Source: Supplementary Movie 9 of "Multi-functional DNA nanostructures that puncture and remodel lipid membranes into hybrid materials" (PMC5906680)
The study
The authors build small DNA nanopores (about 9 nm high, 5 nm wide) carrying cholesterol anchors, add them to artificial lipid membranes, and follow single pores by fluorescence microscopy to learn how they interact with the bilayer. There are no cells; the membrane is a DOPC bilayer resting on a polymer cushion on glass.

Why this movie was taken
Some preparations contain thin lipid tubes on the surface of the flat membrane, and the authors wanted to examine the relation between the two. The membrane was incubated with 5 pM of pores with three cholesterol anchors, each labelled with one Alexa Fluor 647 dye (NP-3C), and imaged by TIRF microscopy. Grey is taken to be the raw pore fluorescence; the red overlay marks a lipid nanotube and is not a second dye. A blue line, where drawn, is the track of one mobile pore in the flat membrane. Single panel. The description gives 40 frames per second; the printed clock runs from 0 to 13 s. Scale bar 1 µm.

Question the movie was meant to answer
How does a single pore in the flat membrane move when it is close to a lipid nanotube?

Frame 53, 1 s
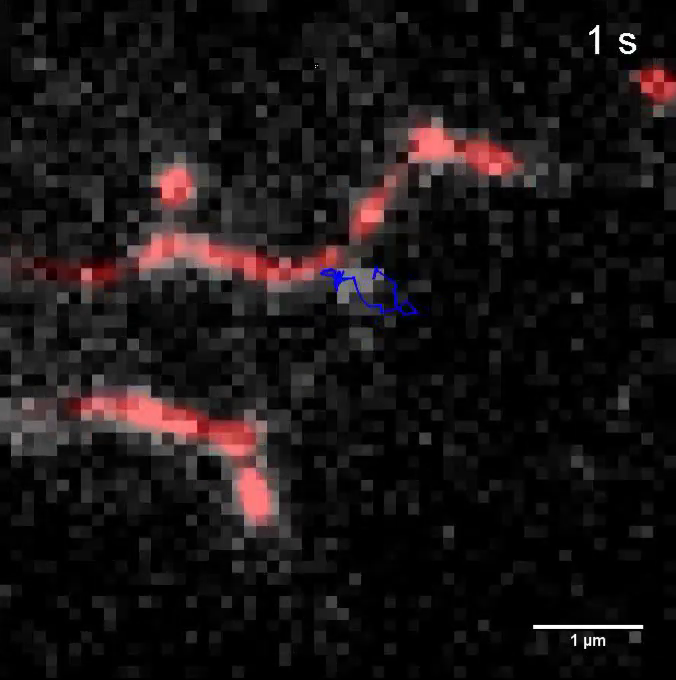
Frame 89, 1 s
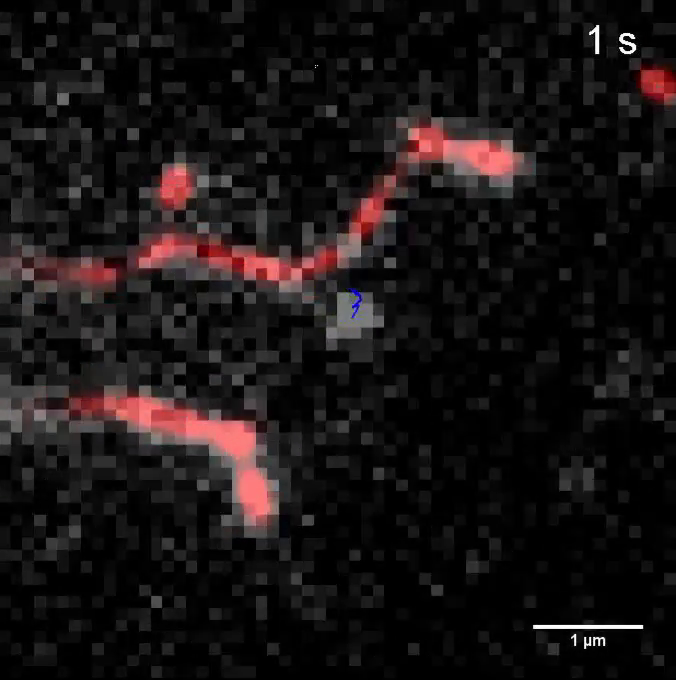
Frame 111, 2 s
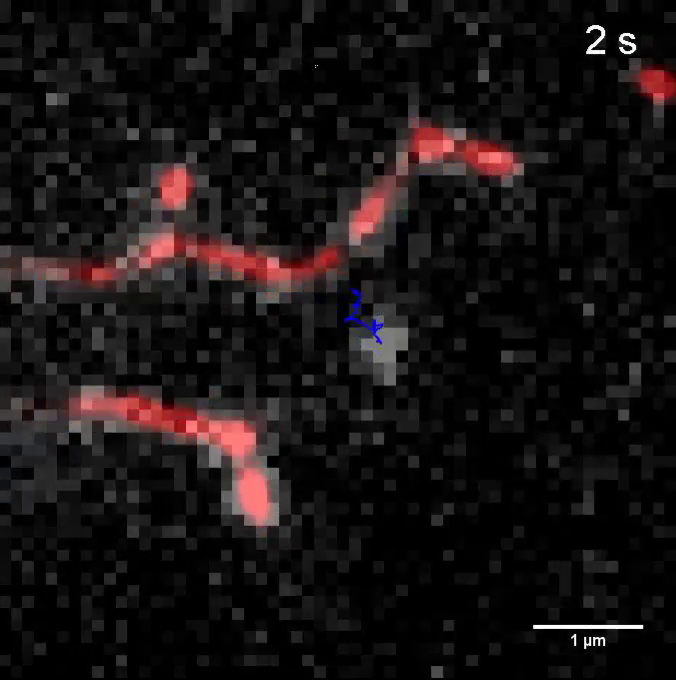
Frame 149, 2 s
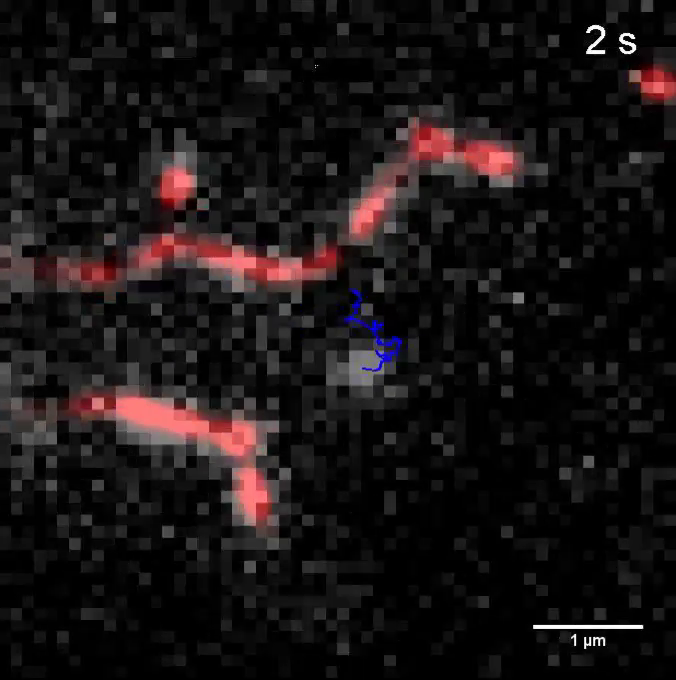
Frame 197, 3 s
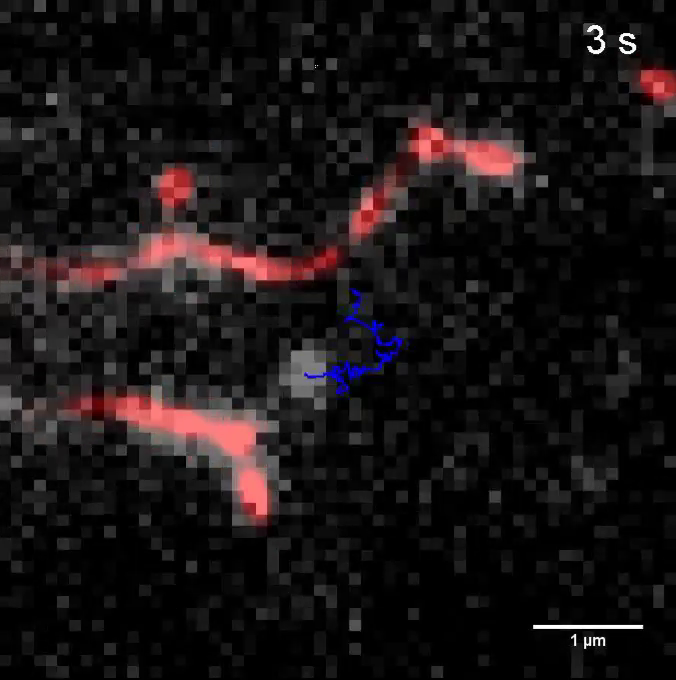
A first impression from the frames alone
Long stays repeatedly occur at one site, the thin break beside the bend. Seen: the early linger (about 0.6 to 1.6 s), the hover at 8 to 9 s and the final retention all lie at or just in front of this break. In frames 59, 79 and 530 dye bridges the break itself. The break may be a narrow neck, a lifted piece of tube or a junction with the flat sheet. Inference: holding may belong to this local structure rather than to tubes in general. A junction would also offer a route from sheet to tube. The pore began here, so repeat visits are partly expected by chance.

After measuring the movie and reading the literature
One pore's stays near a tube break: chance-like
A single DNA pore drifting in a flat membrane lingered twice near a gap drawn in a lipid tube and was finally held on the tube's bend beside it, but none of the three stays was on the gap, and the two earlier ones are no longer than chance would give.

Two limits first. There is no lipid-dye image or bleaching of this tube, so what the break is remains untested; and only one pore was captured, once.

The first reader saw a pore return to a thin break in the tube marking and asked whether it holds pores. Tracking shows 0 of 3 stays on the break. The early linger is 0.28 µm off the tube, the hover 0.46 µm off, and the final stay is on the tube axis but about 0.3 µm along the bend from the break. Dye bridging the break in frames 59 and 79 is consistent with the blurred edge of a spot centred 0.3 µm away.

The pore started 0.35 µm from the break and moves slowly. Simulated walks from that start, reflected by the tube, stay as long (P=0.33), spend as much time near (P=0.26) and slow as tightly (P=0.45). The comparison has some power: a three-fold slowing zone would usually give a lower near/far displacement ratio than the 0.74 seen, which lies at or above 98% of such walks. Weaker trapping stays possible, and the early linger does have the lowest mobility of any sheet phase.

Raw dye runs through the break. The thin stretch is mildly dimmer, from about -0.5 to 0 µm, as is another at +0.7-0.8 µm. The overlay may exaggerate it: red is brightest where this pore finally stayed, and including the pore improves the match between overlay and raw dye only from 0.72 to 0.79. That is a hint, not proof, and Movie 7 did not clearly support it.

Other tube signal does not stay longest at the break: 1.1 s there with a local baseline, 0.5 to 2.5 s over all sites, 2.4 s at the next kink. An earlier 6-s figure for that kink depended on a fixed threshold and is withdrawn.

What remains is one event. At f517-527 the pore moves onto the tube axis beside the bend and stays about 3.2 s, to the movie's end, moving far less than the 1 µm²/s reported for pores in tubes. The paper cites this movie for bouncing, but elsewhere reports immobile pores at kinks and sparse tube-sheet contacts. The event therefore fits what is known. Entry through a contact, arrest at a kink and pinning beneath the tube are all open, and clipped grey values prevent brightness or width from deciding. Many sheet-to-tube captures on lipid-dyed tubes would be needed to show that a break matters.

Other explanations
R1, local sheet-tube contact admitting the pore: for, the capture point, change from 2D to axis-confined motion, contact points inferred in the paper. Against, n=1; the pore explored only about -0.7 to +0.15 µm of the tube, so landing near is not surprising. About 12%.
R2, arrest at a kink (cause of the final stay only): for, paper reports immobile pores at kinks, 1D MSD about 0.012-0.024 µm² where D=1 would give about 1 µm² at 0.5 s, bright Movie 7 bend. Against, one event, and positions shift by about 0.2 µm between f609 and f661, so it is not fully immobile. About 50%.
R3, pinned in the sheet below the tube: position cannot exclude it. About 30%.
R4, break exaggerated by the overlay: for, red is saturated at -0.22 µm where this pore stayed most (20 of 79 points) and falls to 39 and 18 where it never stayed; the blurred overlay fits the mean raw image with the pore (r 0.79) slightly better than without it (0.72). Against, the difference is small, overlay method unstated, and Movie 7 did not clearly support it. Plausible, unproven.
R5, drift or repeated frames: no exact duplicates, mean intensity 19.5 to 17.3; no sign.

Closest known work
PMC5906680 (source, opened): nearest. Same movie; immobile pores at kinks, sparse tube-sheet contacts. It differs in describing only bouncing here. What is left as new is one unreported event, the end-of-movie hold on the bend. PMC5371976 (opened, passages): single lipids show confined, slower motion on curved supported bilayers; same curvature-linked slowing, but lipids over nanoparticles, not pores at tubes. PMC6872175 and PMC3211838 (not opened, search abstracts only): transporter retained in cell protrusions; mechanics of bilayer-nanotube junctions.

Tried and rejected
Spot widening and brightening after f521 (sigma 1.5 to 2.0 px): grey clips near 125, and a clipping-aware fit removes the widening (1.39), so neither width nor brightness is used. 
Fixed-threshold dwell of other pores (break 0.7 s, +1.2 µm kink 6.0 s) exaggerates, because baselines differ. With a local baseline: break 1.1 s, +1.2 µm 2.4 s, bend -0.5 to -0.2 µm 2.0-2.5 s, all sites 0.5-2.5 s; the same measure finds the captured pore (2.6 s, its ceiling). It may include light from the nearby sheet pore. So the break is not the longest, but the 6-s contrast is withdrawn. 
Barrier test by cross-break correlation: uninformative at control sites too. 
Movie 7 overlay gap beside the bend, visible by eye, was not clear in box counts (core overlay 37-56 around the bend), and the one box with zero overlay was also dim in raw dye (0.02 of frames bright), against the idea that overlay gaps are only drawing effects; that support is withdrawn.

